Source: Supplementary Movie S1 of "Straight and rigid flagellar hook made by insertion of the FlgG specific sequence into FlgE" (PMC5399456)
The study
The hook joins the flagellar motor to the helical filament. The authors study Salmonella whose hook protein FlgE carries an 18-residue sequence taken from the rod protein FlgG (flgE+GSS), and test how this insertion affects hook assembly, hook shape and mechanics, and motility.

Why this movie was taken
It is the wild-type control (strain SJW1103) for the swimming comparison; Movie S2 shows the flgE+GSS mutant. Cells were grown at 30 °C to late exponential or early stationary phase, washed, and stained with Cy3 succinimidyl ester dye, which labels both the cell body and the flagellar filaments. They swim freely in liquid motility medium, filmed by fluorescence microscopy (150× oil objective, EMCCD camera). Single greyscale panel, 80 frames, 187 × 147 pixels. Frame interval and pixel size are not stated; no clock or scale bar is visible in the frames checked.

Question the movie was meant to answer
How do wild-type cells move in liquid, and how are their flagellar filaments arranged relative to the cell body while they do so?

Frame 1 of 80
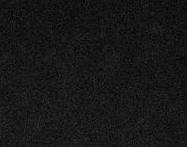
Wild-type Salmonella swims by turning several long helical filaments, each driven by a rotary motor in the cell envelope and joined to it by a short curved hook made of FlgE. The hook has to bend yet still pass on torque, like a universal joint, so that motors scattered over the cell body can all point their filaments the same way. From other work, counterclockwise rotation lets the left-handed filaments gather into one bundle behind the body and push it forward (a run); when one or more motors switch to clockwise, filaments change shape and leave the bundle, and the cell tumbles and reorients. The rod protein FlgG builds a straight, stiff structure, so putting its sequence into the hook tests whether bundling depends on hook flexibility. This strain, with its unmodified hook, sets the normal pattern: where the Cy3-stained filaments lie relative to the body as the cell moves.

At the start, no cell can be made out in the focal plane. Even brightened, the field holds only noise and compression texture, with neither a stained rod-shaped body nor a filament bundle. That is plausible for free swimmers crossing a small, thin imaged volume, and so far says nothing about motility or bundling.

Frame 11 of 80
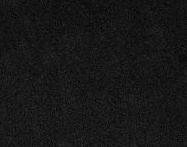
No stained cell enters the focal plane over these ten frames, so the wild-type swimmers have yet to show how they hold their filaments. Brightened, the field still holds only noise: faint bright patches come and go from one frame to the next, and none keeps a rod shape or moves along a continuous path as a swimming body or trailing bundle would. The cells are probably swimming outside this small, thin imaged slice. A cell far out of focus would spread its Cy3 light too thinly to stand out here, and single filaments, which carry much less dye than the body, would be lost first. The empty field therefore reports where the cells happen to be, and gives no evidence for or against motility or bundling.

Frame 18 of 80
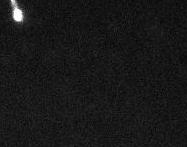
A wild-type cell now swims into view with its body leading and what is probably its flagellar bundle trailing behind. The Cy3-bright body crosses the edge of the field at about frame 12, then advances steadily by roughly a third of its length per frame, with no stop or sharp turn. Behind it comes a narrower, dimmer tail, in line with the path and still running out of view. Being thinner and dimmer than the body, the tail fits several filaments gathered together better than a second cell, though no separate filaments or helical waves can be resolved.

At this scale a bacterium does not coast, so steady progress needs continuous thrust, probably from motors turning counterclockwise, with flexible hooks letting their filaments point rearward together. Fluid drift could also carry a cell, but would not by itself explain a tail trailing along the path. The cell therefore appears to be in a run.

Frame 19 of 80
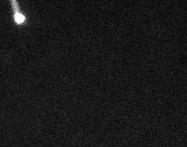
The wild-type cell keeps running, with no tumble. Its body advances by about a quarter of a body length along nearly the same line, a slightly shorter step than before, and more of the tail has come into view behind it as one narrow, continuous strand joined to the rear. The strand stays roughly aligned with the path and does not splay, which strengthens the reading that the filaments are bundled and pushing from behind.

The body looks rounder than in the previous frame, when it was clearly longer than wide. A rod probably looks this way when it tilts partly toward the viewer. In other work, the body counter-rotates to balance the torque of the bundle, and wobbles because the bundle pushes it off axis (PMC6126814). One frame cannot separate such a wobble from a slight change in focus or glare from the very bright body, so this remains a guess.

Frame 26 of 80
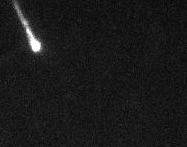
The wild-type cell keeps running, pushed by a bundle that stays together over at least three body lengths behind it. The tail still extends out of view, follows the nearly straight path and never splays, so no motor switch large enough to break up the bundle is visible. The body's steps lengthen from about a third to nearly half a body length per frame. Either thrust rises or the path turns more into the focal plane; these frames cannot tell which.

The body's bright outline swings from crosswise to the path, to round, to oblique, to crosswise again, then round and finally lengthwise. This repeated change supports the wobble guessed earlier: the rod probably rolls at an angle to the path, counter-rotating against the bundle, while flexible hooks keep the filaments aligned behind it. Brighter patches along the tail might be helical turns crossing focus, but noise and compression make this uncertain.

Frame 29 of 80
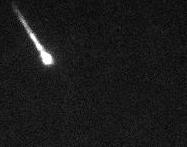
The wild-type cell is still running, veering slightly, and its bundle follows the body round without coming apart. The body advances about a third to half its length per frame, so the faster pace roughly holds. Its heading is slightly oblique to the tail, whose axis swings by only several degrees while its rear portion keeps to the track already swum. Such gentle curving probably comes from body wobble or rotational Brownian motion; a tumble should turn the cell more sharply and loosen the bundle.

The tail fades close to the edge of view, so most of the bundle may now be visible, roughly four body lengths. Its brighter front part probably holds more overlapping filaments, with only the longest reaching the dim rear, although the rear could instead lie out of focus. The strand briefly looks broader and dimmer, then narrow again, which fits a focus change better than filaments leaving and rejoining. Flexible hooks would let the bundle keep its alignment as the body rolls beneath it.

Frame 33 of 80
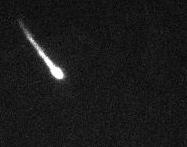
The wild-type cell is still running, and its bundle now comes fully into line with the heading. The body advances by roughly a third of its length per frame, at the lower end of its recent pace. The tail axis swings by about another 4°, removing most of the mismatch seen earlier, so the bundle is being drawn round behind the body on a gently curved run.

The tail's faint rear end now lies clear of the edge of view, supporting a visible bundle length of about four body lengths. It keeps pace with the body, as attached filaments should, and does not stay behind as a stationary streak would. No filament is seen splaying away.

The body again alternates between rounder and more elongated outlines, ending lengthwise, consistent with continuing wobble. In other work bodies roll many times per second, so this sampling may not reveal the true rate. Probably the flexible hooks keep adjusting their bend as the body rolls, holding the filaments together.

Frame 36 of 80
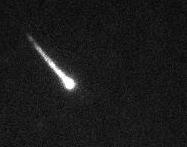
The wild-type cell is still running and has begun to veer again, while its bundle trails intact behind it. The body advances about 0.4 of its length per frame in three similar steps, a little faster than over the previous few frames. Over the interval its heading lies 10° or so off the tail axis, so the full alignment noted at frame 33 was only temporary. The tail swings about 5° towards the new heading, mostly in the first two steps, and its rear continues closer to the older direction. This fits filaments pulled round a gentle curve, with no abrupt reorientation or splaying to suggest a tumble.

The body turns from lengthwise to crosswise, then rounder, and its individual steps zigzag slightly. Both fit the off-axis rolling proposed earlier, although centring on such a saturated body is imprecise. The tail keeps nearly the same length, so the filaments probably remain gathered, with their hooks taking up the changing angle between body and bundle.

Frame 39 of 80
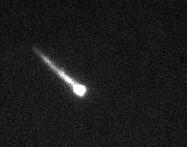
The wild-type cell keeps running with its bundle intact, but its advance slows. The body's steps shrink from roughly a third of a body length to about a fifth by the last frame. Its heading holds 12–15° or so off the tail axis, while the tail turns about 6° toward that heading, mostly in the first two steps. The rear of the bundle also sweeps sideways, opposite to the body's veer, so body and filaments pivot partly as one unit; "pulled round" in my last note described only part of this turn.

The bundle's rear half dims and only its front part stays bright, while the body ends rounder. Together with the shorter steps, this probably means that the cell is tilting out of the focal plane. Weaker thrust or slight loosening of the bundle could also contribute, but no filament visibly splays and there is no sharp turn, so a tumble is not shown.

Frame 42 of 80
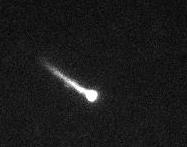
The wild-type cell keeps running along a steady curve, its motors probably still all turning counterclockwise, because its filaments stay gathered in one bundle behind the body. The body advances by roughly a third of its length per frame, so the slowing at frame 39 was brief and lost thrust is an unlikely cause. The bundle keeps its length but becomes broader and more diffuse: by frames 40 and 42 its rear half looks about half as wide again as it did while sharp near frames 33–36. Defocus is the likeliest reason, which supports the earlier suggestion that the cell, or at least its bundle, is tilting out of the focal plane. Slight loosening would look similar, but no filament leaves.

The tail axis turns another 7° or so the same way, mostly in the first two steps, while the heading stays about 10° or more ahead. The faint rear again sweeps opposite to the body's sideways drift, so body and bundle still pivot partly together. A one-way curve could come from rotational drag near the glass, as seen in other swimming bacteria (PMC4438609), although chance rotation remains possible.

The body looks crosswise, then lengthwise, then rounder again, consistent with flexible hooks accommodating its wobble.

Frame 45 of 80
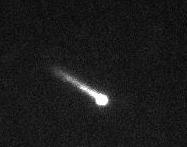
The wild-type cell is still running and curving the same way, with its filaments gathered behind it, so no motor switch strong enough to break up the bundle is visible. The body's steps run from about a fifth to just over a third of its length, then a little under a third. This is probably frame-to-frame variation from wobble, since no slowdown persists. The heading stays steady about 10° ahead of the tail axis, which turns only a few degrees, mainly in the first step. The turn is therefore gentler than before, and the lasting offset suggests thrust not quite in line with the body's motion.

The bundle's rear end becomes dimmer, broader and slightly shorter in view, while its front stays bright and narrow. The rear has probably dipped out of focus; filament tips separating slightly would look similar, but no distinct filament leaves. The body changes from slightly crosswise to more lengthwise, consistent with continued rolling beneath flexible hooks.

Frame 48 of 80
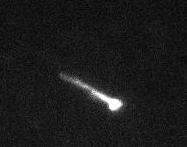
The wild-type cell is still in its run, and the rear of its bundle comes back together in view. The broad, dim end narrows in frames 46 to 48 until the tip is well defined again, about four body lengths behind the body. This supports the earlier reading that the rear had dipped out of focus, and makes separating filament tips less likely. The strand is not yet as sharp as earlier in the run: its front half stays broad, with a ragged edge midway along in frame 48, which could be leftover defocus or a helical turn.

The body advances about a third of its length per frame in three fairly similar steps, so thrust is probably steady. The heading stays 10–15° ahead of the tail axis, which turns only 2–3° the same way, mainly in the last step. In that step the rear again moves sideways against the body's veer, so body and bundle are still pivoting partly as one.

The body goes from round to an oblique, lopsided outline, consistent with continued rolling at an angle to filaments that flexible hooks keep aligned.

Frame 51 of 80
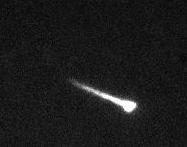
The wild-type cell keeps running with its filaments gathered behind it, and body and bundle now point a little further apart. The body advances about a third of its length in each of the first two steps, then rather more, so thrust does not falter. The heading averages about 20° ahead of the tail axis, up from 10–15°, while the tail turns about 7° the same way, most of it in the last step. The turn is sharper than in the previous few frames, but it is smooth and has no sudden reorientation to suggest a tumble.

In frame 49 the front half of the bundle looks broader and uneven, but two frames later it is one tight strand again. Filaments loosening briefly, or a helical turn crossing focus, could look like this, although compression makes a single frame unreliable. The body still moves a normal distance in that frame, so any loosening cost little thrust. The body goes from lopsided to round and back, as expected of continued rolling. The bundle stays joined despite the larger offset, consistent with hooks that bend while still passing on torque.

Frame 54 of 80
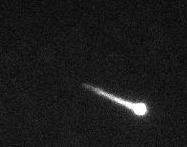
The wild-type cell keeps running with one joined bundle, but its advance slows and its one-way turn pauses. The body moves over a third of its length, then only about a fifth, then between a quarter and a third. Its heading zigzags and averages only 5–10° from the tail axis, so much of the offset at frame 51 has gone. The tail ends within a couple of degrees of where it began, with no lasting turn and no splaying.

In frame 53, with the shortest step, the bundle looks broader and uneven, and a frame later it is tight again. Brief loosening could cut thrust this way, but the front half looked just as broad in frame 49 without any short step. In frame 53 the rear of the bundle also keeps moving forward by about 0.4 body length while the body moves only half as far, so the cell as a whole does not clearly stall. Body and bundle rolling at a rate the camera undersamples explains both better. The body goes from lopsided to lengthwise, crosswise and then round, as continued wobble would produce. Since the bundle stays attached and propulsive, a full tumble is unlikely.

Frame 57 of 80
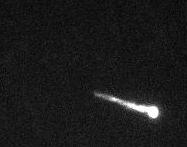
The wild-type cell keeps running behind an intact bundle and starts turning again after its pause. The body advances about a third of its length per frame, easing to a little over a quarter, so the pace mostly recovers after frame 53. The tail axis holds nearly still in the first step, then swings about 5° over the next two as the heading moves roughly 10° or more ahead of it. The rear again sweeps against the body's veer, so body and filaments pivot partly together.

The bundle's front half looks broader and uneven at frame 56, yet the step is not clearly short. Like frame 49, this argues against a loosened bundle as the cause of short steps, and favours helical turns or rolling sampled at different phases.

At frames 55 and 57 the body lies obliquely and the bundle meets it off-centre, but more centrally in between, consistent with wobble. Flexible hooks probably absorb this changing angle.

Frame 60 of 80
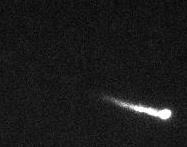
The wild-type cell is still running with its filaments gathered behind it. It goes about a fifth of a body length, then over 0.4, then a little under a third. The short and long steps average to the usual pace. A swimmer without inertia cannot make up lost distance by coasting, so wobble or uneven frame timing explains this better than a motor switch.

The bundle again looks broader and uneven at frame 58, with the short step, as it did at 53. Frames 49 and 56 looked as broad without a clear short step, so the two are not reliably linked, and the quick catch-up also argues against lost thrust. The heading averages under 10° off the tail axis, which itself swings only about 3°.

By frame 60 the front half is bright with slight bulges, possibly helical turns, while the rear dims and broadens, probably from defocus, since no filament splays. The body goes from oblique to compact, and the bundle meets it more centrally, consistent with rolling on flexible hooks.

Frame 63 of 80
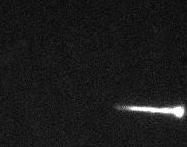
The wild-type cell is still running, but it turns more sharply than in the last several notes, and its bundle stays together throughout. The tail axis swings about 12°, mostly in the first and last steps, and the heading stays 15–20° ahead of it. The rear of the bundle sweeps sideways by a little over half a body length, somewhat more than the body drifts the other way, so the cell pivots about a point in the front half of the bundle. Off-centre thrust, drag near the glass or rotational Brownian motion could do this. One motor switching briefly is possible, but no filament leaves the bundle and the body keeps advancing by about a third of its length per frame.

The bulges at frame 60 give way to a smooth strand, bright along more of its length, which supports defocus or helix phase over loosening. The body looks oblique, then nearly crosswise, consistent with wobble beneath flexible hooks. It is now about to leave the field.

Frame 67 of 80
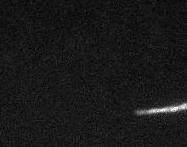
The wild-type cell swims out of view still in its run, with its filaments gathered into one strand to the end. The body is cut off by the edge at frame 65 and gone by frame 66, yet the bundle's rear tip keeps advancing, by roughly a third to just under half a body length per frame. The motors are therefore probably still turning counterclockwise, although the body itself can no longer be checked.

The cell also keeps curving the same way. The tail axis swings about 10°, with the rear sweeping sideways mainly in the first two steps before mostly following forward. The strand bends slightly, but not always in the same sense: in frame 65 its rear is the steeper part, in frame 67 its front. A flexible bundle lagging behind a turning body should bend one way, so a helical bundle caught at different phases fits better.

From frame 66 the middle of the visible strand looks dimmer and mottled while the rear tip stays as bright as before. Because the same stretch of strand dims, loss of the brighter front from view cannot explain it; a change of focus is likelier, and fading dye should also have dimmed the tip. No filament splays, so a tumble is not shown.

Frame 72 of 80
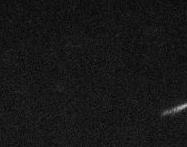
The wild-type cell is most likely still running just outside the field, because the part of its bundle left in view is drawn steadily after it as one gathered strand. The rear tip moves forward by about a quarter to half a body length per frame, with its largest step at the end, so nothing suggests falling thrust. About two body lengths of filament remain visible.

The strand's axis swings another 12° or so the same way, mostly by frame 70, while the tip drifts outward; in the last step the axis changes little and the tip moves back along its line. During the swing, in frames 68 to 70, the front of the strand is consistently steeper than its rear, as expected if flexible filaments lag behind a turning cell. The bend disappears in frame 71 when the turning pauses, although the short, dim remnant is hard to judge by frame 72.

The rear dims in frames 71 and 72, probably through defocus and because only its sparser end, with fewer overlapping filaments, remains. No filament splays, but the body and hooks are out of sight, so a motor switch there cannot be excluded.

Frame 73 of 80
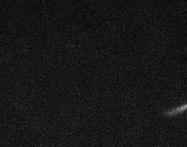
The wild-type cell is probably still running beyond the field, since its bundle is drawn after it by roughly another third of a body length in this one frame. The blurred rear tip makes that step approximate, but it lies within the usual pace, and the strand's axis holds nearly steady. This continues the pause in turning seen in the last step and gives no sign of lost thrust. About one and a half body lengths of filament remain in view.

The strand is now broader and dimmer, and its end looks frayed. Defocus is the likeliest cause, because the whole visible strand softens together and the rear has blurred and recovered before. Slight separation of filament tips would look similar, and noise and compression at this low signal prevent a firm choice. No distinct filament leaves the strand, so neither unbundling nor a tumble is shown.

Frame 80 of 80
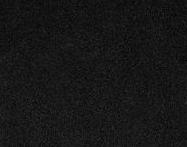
The wild-type cell leaves with its filaments trailing last, but its final pace is unclear. The rear tip first moves forward by about 0.4 body length per frame. After frame 75 it averages closer to 0.2, until only a trace remains at the edge in frame 80. Weaker thrust, tilting out of focus or a sideways sweep could slow the tip, and with so little dim strand left its end is hard to place. A tumble outside the field cannot be excluded, so continued running is less certain here than in my recent notes.

Between frames 74 and 75 the remnant loses about half its brightness and turns broad and diffuse. It never sharpens or brightens again, but shrinks as a faint smudge that drifts toward the inside of the turn. The end of the bundle has probably left the focal plane as it leaves the field, although spreading filament tips could look similar.

Overall, this cell swam body first along a curved run, with one bundle about four body lengths long behind it and no tumble seen. That pattern fits flexible wild-type hooks that pass on torque, but one cell cannot prove their mechanical role. The mutant comparison is needed for that.

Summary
Wild-type *Salmonella* swims by turning helical filaments through FlgE hooks that bend yet pass on torque, so motors spread over the body can drive one rearward bundle. Times are frame numbers, since no interval is given.

The field is empty at frames 1–11. One Cy3-stained cell enters at about frame 12, body first, trailed by a narrow strand about four body lengths long, probably its filament bundle. It advances by roughly a third of a body length per frame, with isolated short steps but no visible stop or tumble. The strand's axis turns gradually one way, by about 40° between frames 29 and 60, with a pause near 54, then more sharply, for nearly 80° in all by frame 72. The strand looks broad and diffuse at about frames 40–46, probably out of focus, and its rear sharpens again by 48. The body's changing outline suggests wobble as it rolls against the bundle. The body leaves by frame 66, and the strand follows. Its tip appears to slow after frame 75, when it is faint and blurred, so running cannot be judged there, and only a trace remains by frame 80.

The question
The movie answers partly. Frames 18–63 show clearly that this wild-type cell swims forward along a smooth, gently curved path, body leading, with its stained filaments gathered behind it; frames 29, 51 and 63 show the arrangement best. The strand stays attached while its angle to the heading varies, as expected if flexible hooks let filaments bundle. In Movie S2 the flgE+GSS cell instead carries one strand ahead of its body and one behind, so a single trailing bundle is not simply what this staining always shows.

The movie does not resolve separate filaments, hooks, helical waves or rotation direction, so filament number and counterclockwise rotation are inferred. It follows one cell, shows no tumble and gives no absolute speed. With one cell per strain, the role of hook flexibility needs more cells.

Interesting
The run curves persistently one way (frames 29–72), with a radius of roughly 11–12 body lengths. Rotational drag near the glass could cause this, as could off-centre thrust or chance. The curve is clear; its cause is uncertain. The mutant in Movie S2 curves the same way, which fits surface drag but is only one more cell. Tracking many cells at known heights would test it: surface drag predicts one handedness beside a solid wall (PMC4438609) that fades away from the glass.

The body's outline keeps alternating between lengthwise, crosswise and round (frames 19–63), and its heading often differs from the bundle axis. This probably reflects rolling at an angle to the thrust, with moderate confidence, because the body is saturated and sampling may be too slow. High-speed imaging with less saturation could measure wobble, and comparing mutants could test hook stiffness.

The bundle looks broader or uneven during the short steps at frames 53 and 58, but equally so at 49 and 56 without a clear one. Brief loosening could reduce thrust, but this mixed record favours undersampled rolling, focus changes or compression. Confidence is low. Faster uncompressed imaging, including a smooth-swimming *cheY* mutant, would show whether motor switching is involved.

